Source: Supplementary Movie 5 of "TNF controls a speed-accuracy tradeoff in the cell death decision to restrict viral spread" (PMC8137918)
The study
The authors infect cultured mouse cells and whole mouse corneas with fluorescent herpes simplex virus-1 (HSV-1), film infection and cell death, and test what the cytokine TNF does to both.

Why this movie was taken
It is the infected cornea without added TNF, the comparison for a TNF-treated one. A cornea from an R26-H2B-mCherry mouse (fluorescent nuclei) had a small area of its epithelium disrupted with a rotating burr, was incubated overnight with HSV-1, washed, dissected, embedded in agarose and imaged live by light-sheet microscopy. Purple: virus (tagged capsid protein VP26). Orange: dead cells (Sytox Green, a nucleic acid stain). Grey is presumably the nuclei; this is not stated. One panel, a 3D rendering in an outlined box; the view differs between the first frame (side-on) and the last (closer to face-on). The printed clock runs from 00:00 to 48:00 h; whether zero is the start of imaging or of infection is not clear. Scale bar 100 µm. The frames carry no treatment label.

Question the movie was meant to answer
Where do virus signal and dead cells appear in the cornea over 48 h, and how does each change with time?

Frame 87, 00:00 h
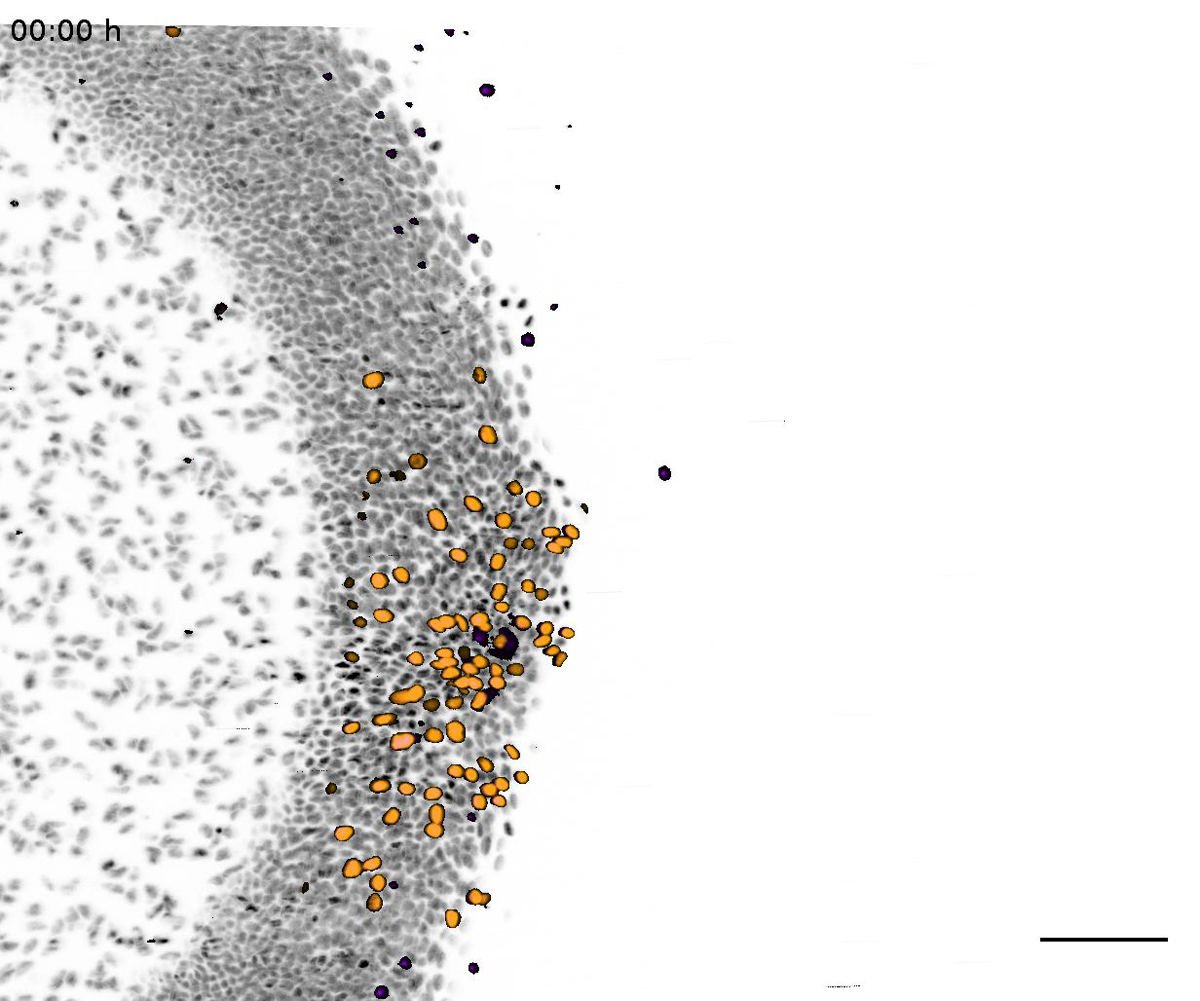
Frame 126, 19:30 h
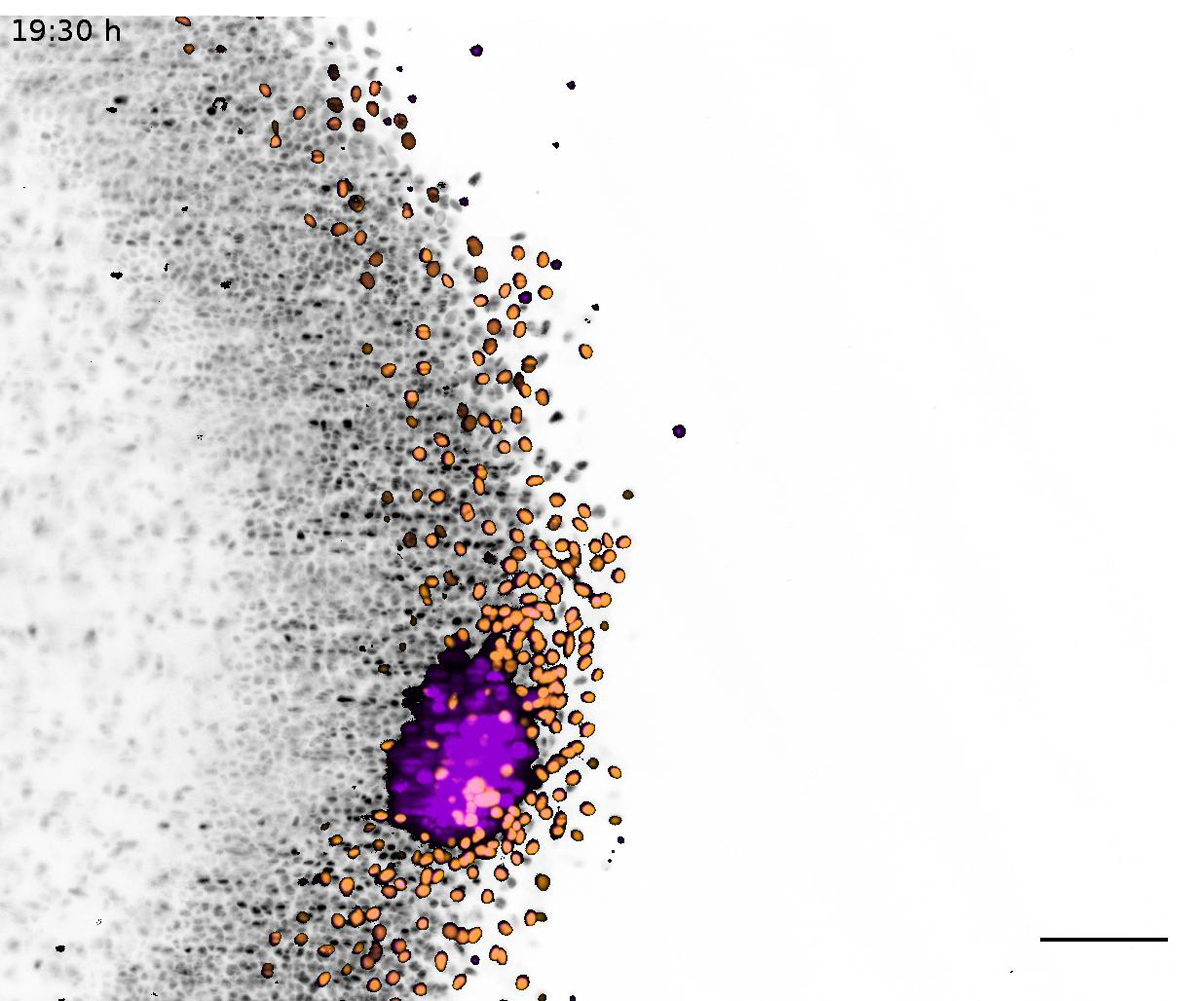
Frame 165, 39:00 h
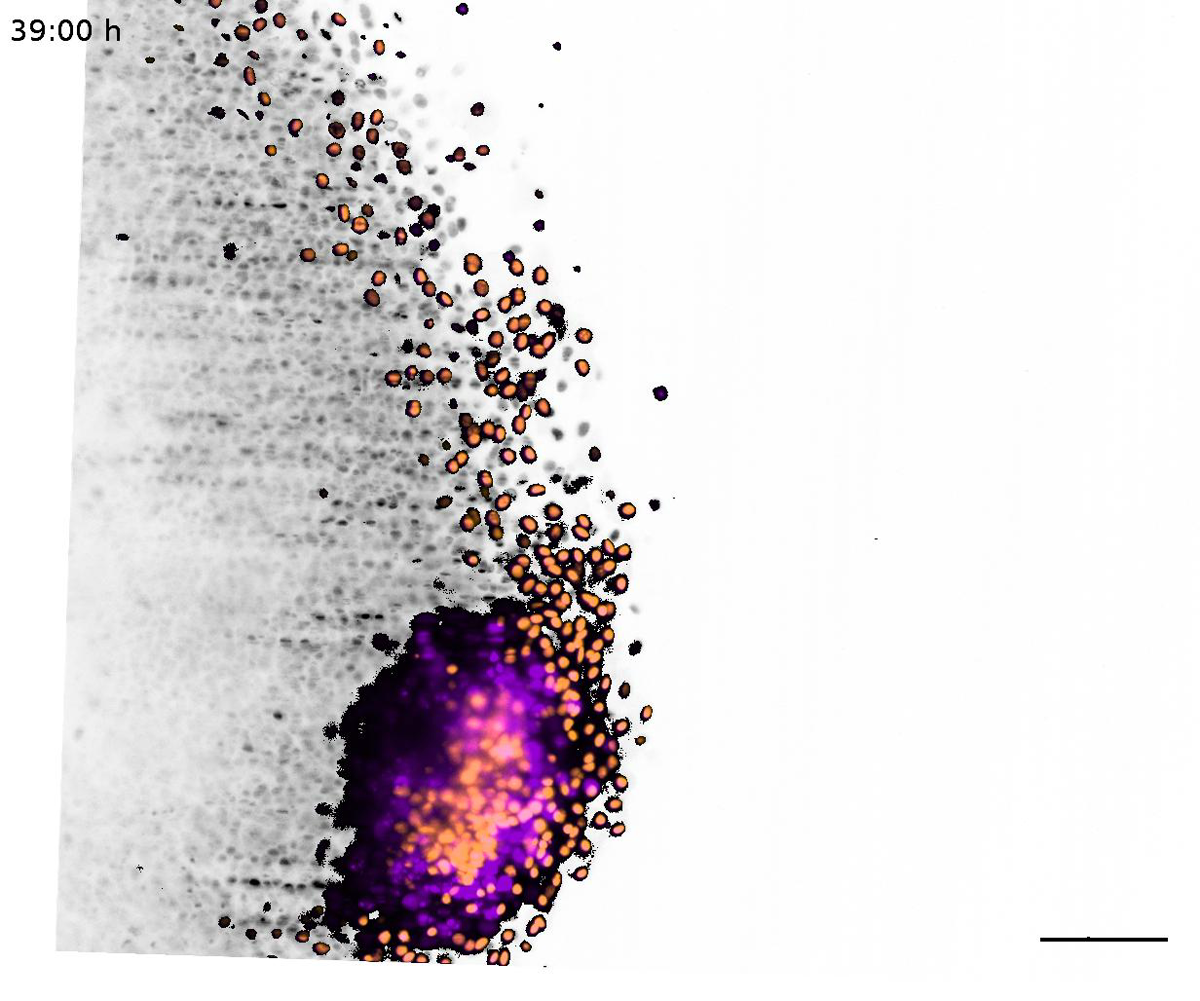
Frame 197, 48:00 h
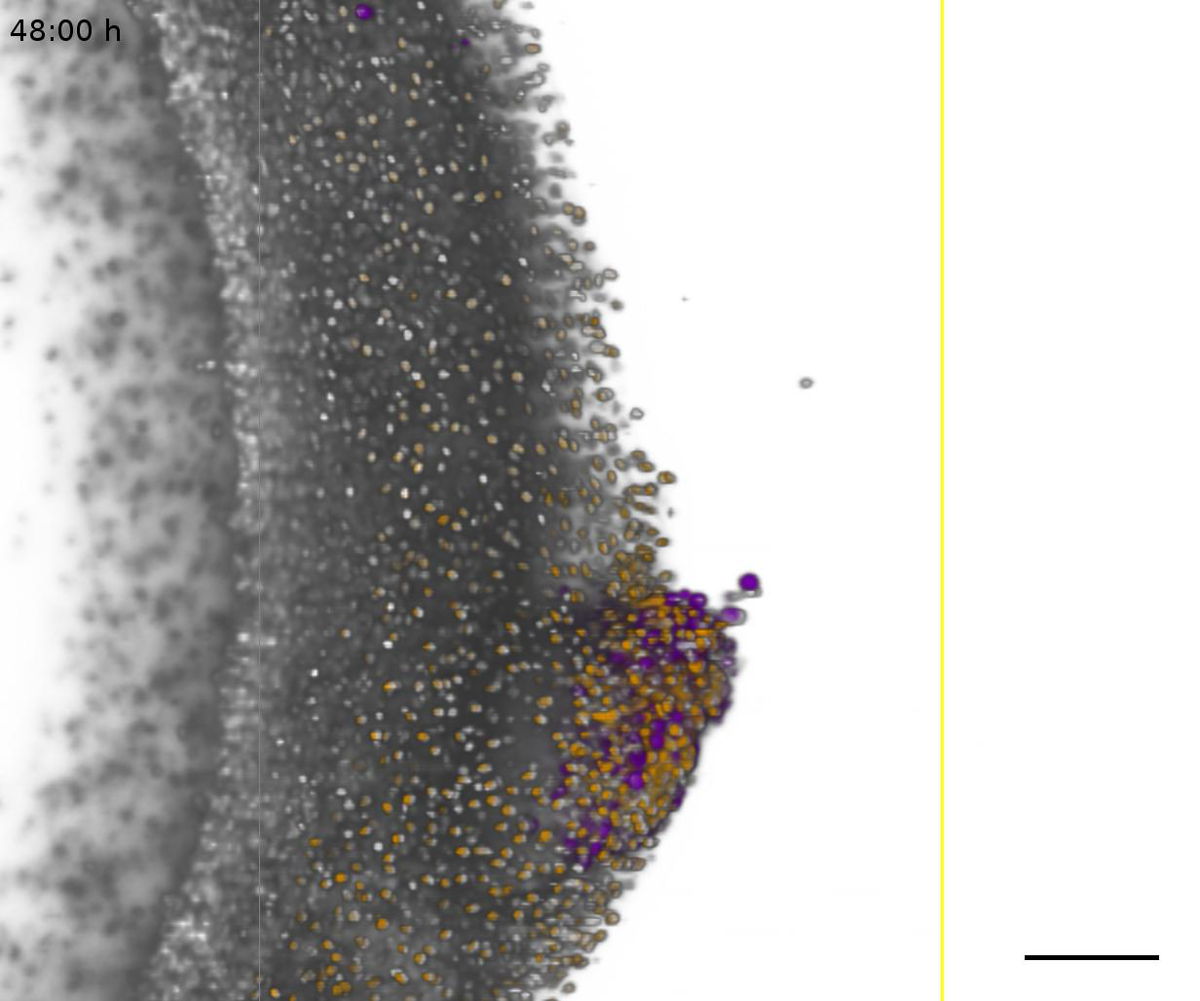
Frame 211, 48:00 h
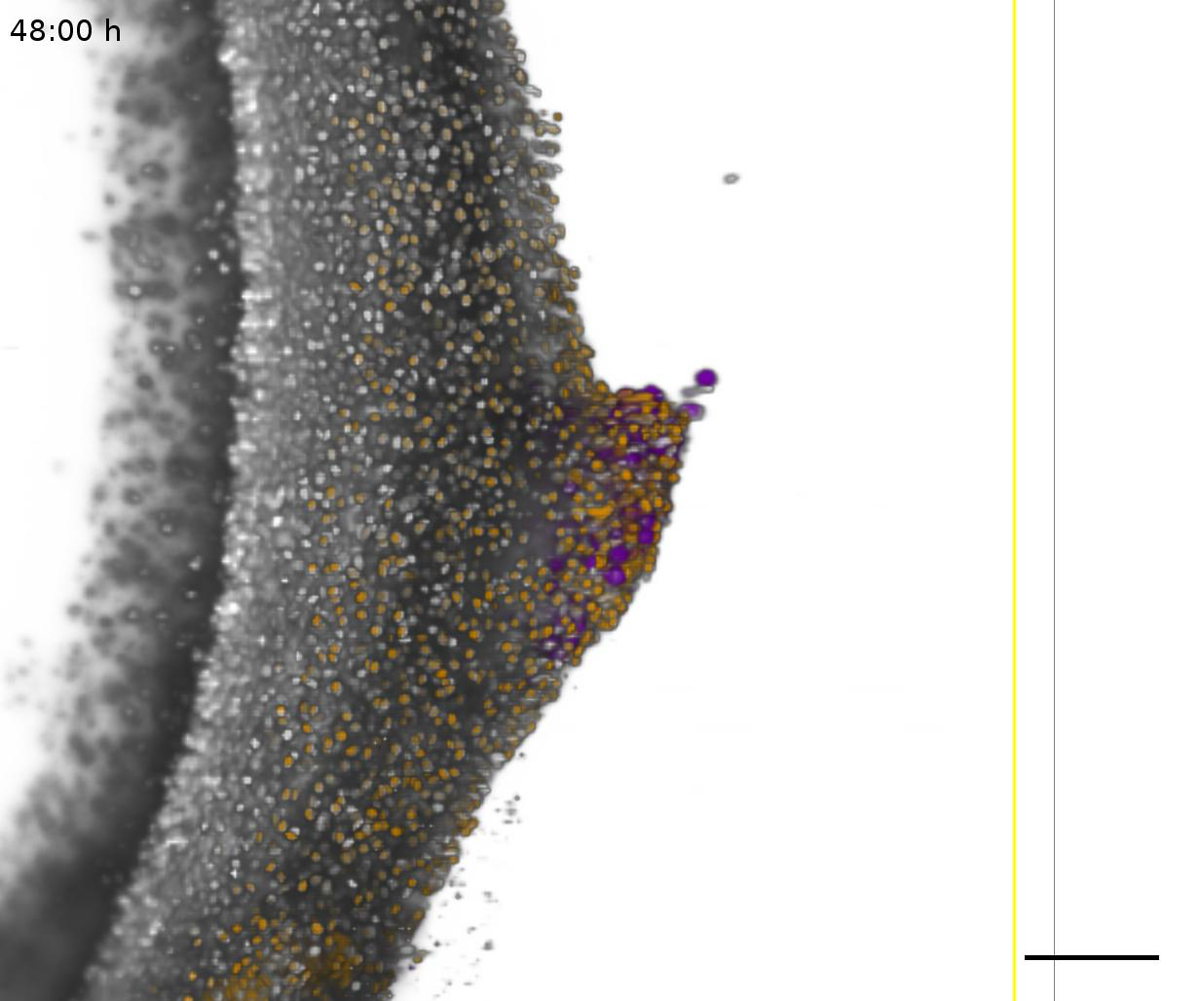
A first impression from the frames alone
The infection front nearly stalls beside a dense patch of dead cells and advances faster at the opposite end. The end of the focus beside the densest patch of VP26-poor dead cells moves little, while the other end advances much farther and reaches the edge of the section. Flank corpses keep nearly the same places, so tissue drift does not obviously create the difference. Cells that die before making virus may act as a firebreak, because HSV-1 needs living hosts. This would be a local version of the protection that early death could give. The faster end also has dead cells, though they look sparser, and the inward front is slow among living cells, so cell type or geometry may matter as well.

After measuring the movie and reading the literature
Lopsided herpes spread not explained by dead cells
In one infected mouse cornea the virus patch grew faster towards one end for about a day, yet similar numbers of dead cells lay ahead of both ends beforehand, so their density does not explain the difference.

The tests that would settle this cannot be run: only rendered frames of one section of one focus are available, with no 3D perimeter, no identifiable cell layer and no second focus. The cause of the lopsided growth is therefore untested. What can be tested is whether the number of dead cells ahead of the front predicts it, and it does not.

The lopsided growth is seen. Between 20 and 44 h the upper edge of the virus moved 43 µm and the lower 94 µm. Tracked dead cells drifted towards the lower end; allowing for this leaves about 52 against 81 µm. With each flank corrected by its own dead cells, the lower end was faster in 4 of 6 intervals for the whole visible envelope and in 6 and 5 of 6 at two brighter cut-offs. The difference is strongest at about 9.5-25.5 h and weak later, so it fills only the start of the claimed window. A true stall appears only if dim virus is ignored. Dim signal partly reflects halo, which also rises far from the focus.

If dead cells formed a firebreak, more should have lain ahead of the slow end. At 12.5 h there were 27 within 47 µm of the upper front and 21 of the lower, or 23 against 24 and 24 against 21 at brighter cut-offs. By 28.5 h, 21 of 21, 23 of 24 and 21 of 21 of the lower ones were inside the virus area. Similar numbers thus met opposite outcomes. The speed gap also did not grow with the difference in dead-cell cover: 8 of 9 rank correlations were negative, though each rests on six intervals. Round the perimeter, speed was weakly positively related to cover, and near zero along the epithelium; layer may produce the positive sign.

Some measurements favour the firebreak. The upper side had slightly more dead-cell cover in 14 of 18 comparisons. At brighter cut-offs just 5 of 23 and 4 of 24 upper dead cells were inside virus by 28.5 h. I therefore withdraw the claim that they were overrun at both ends. This partly restates the slow front, but a barrier depending on depth or arrangement rather than density remains possible, at about 13%.

Tissue stretch, a steep-sided nodule, layer and the data edge are plausible contributors, none shown. Neither other movie opened can test it. The paper shows this focus in Fig. 5B,C and calls the spread radial; Fig. 4 models no local barrier. Uneven HSV-1 spread in cultured cornea is already published.

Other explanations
1. Firebreak by cells dead before the front. About 13%. For: upper cover was higher in 14 of 18 comparisons, clearly so with brighter cut-offs after 25.5 h (0.20-0.26 v 0.12-0.13). At brighter cut-offs only 5 of 23 and 4 of 24 upper corpses were inside virus by 28.5 h, against 23 of 24 and 21 of 21 lower ones. That is partly circular, since it restates the slow upper front, but it means I cannot say the upper corpses were overrun; the dim-envelope figure (23 of 27) may include halo. Against: equal starting numbers gave opposite outcomes; the speed gap is small when the corpse gap is largest (25.5-31.5 h); perimeter correlation of speed with cover is positive (0.32, n=72; 0.31, n=64; 0.16-0.32), near zero in tangential sectors (0.05-0.16, p 0.29-0.74). Sectors are not independent and layer may drive the positive sign. An effect of corpse depth or arrangement, not density, is untested.

2. Layer, wound direction or tissue shape favours the lower end. About 35%, within the 70%. For: slow inward spread without corpses; flank stretch; steep-sided nodule and a dead-cell ring to one side at 48 h. Against: layer cannot be identified, and matching the ring to the lower end is inference from camera rotation.

3. Pure artefact of drift, slab or display. About 15%. For: percentile display scaling, halo growth, data edge. Against: seen at three cut-offs after local correction.

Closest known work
Nearest opened: PMC5309814 (passages): HSV-1 in porcine cornea ex vivo spreads in dendritic, hence unequal, colonies. Differs: 24 h snapshots, no dead-cell map.
PMC8137918 (source, opened): same movie, radial spread and dead core, death restricts virus overall. Differs: no perimeter analysis.
PMC12068712 (opened, passages): porcine corneal explant; foci stay in epithelium, superficial flattened layer not infected. Differs: no front speed.
PMC7375596 and PMC9317890: search openings only (human cornea dendritic keratitis model; travelling-wave model of viral infection).
In 5 searches I found no paper measuring corpses as a local barrier to HSV-1 in cornea. What is left as new is only the live speed difference in one focus, without a cause.

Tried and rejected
An area-opening mask merged corpse belts into the focus and was replaced by one that masks corpses. Patch phase correlation gave an implausible early jump, so corpses were tracked individually. Bright-purple edges alone are unreliable late because the bright area collapses. My first claim that corpses were overrun at both ends (94% and 100%) was withdrawn: it used the dim envelope only and fails for the upper end at brighter cut-offs. A global drift correction gave 'lower faster' more often in the envelope than local correction does. In a check sectors touching the data edge were excluded. The TNF movie was measured but not used as a test.

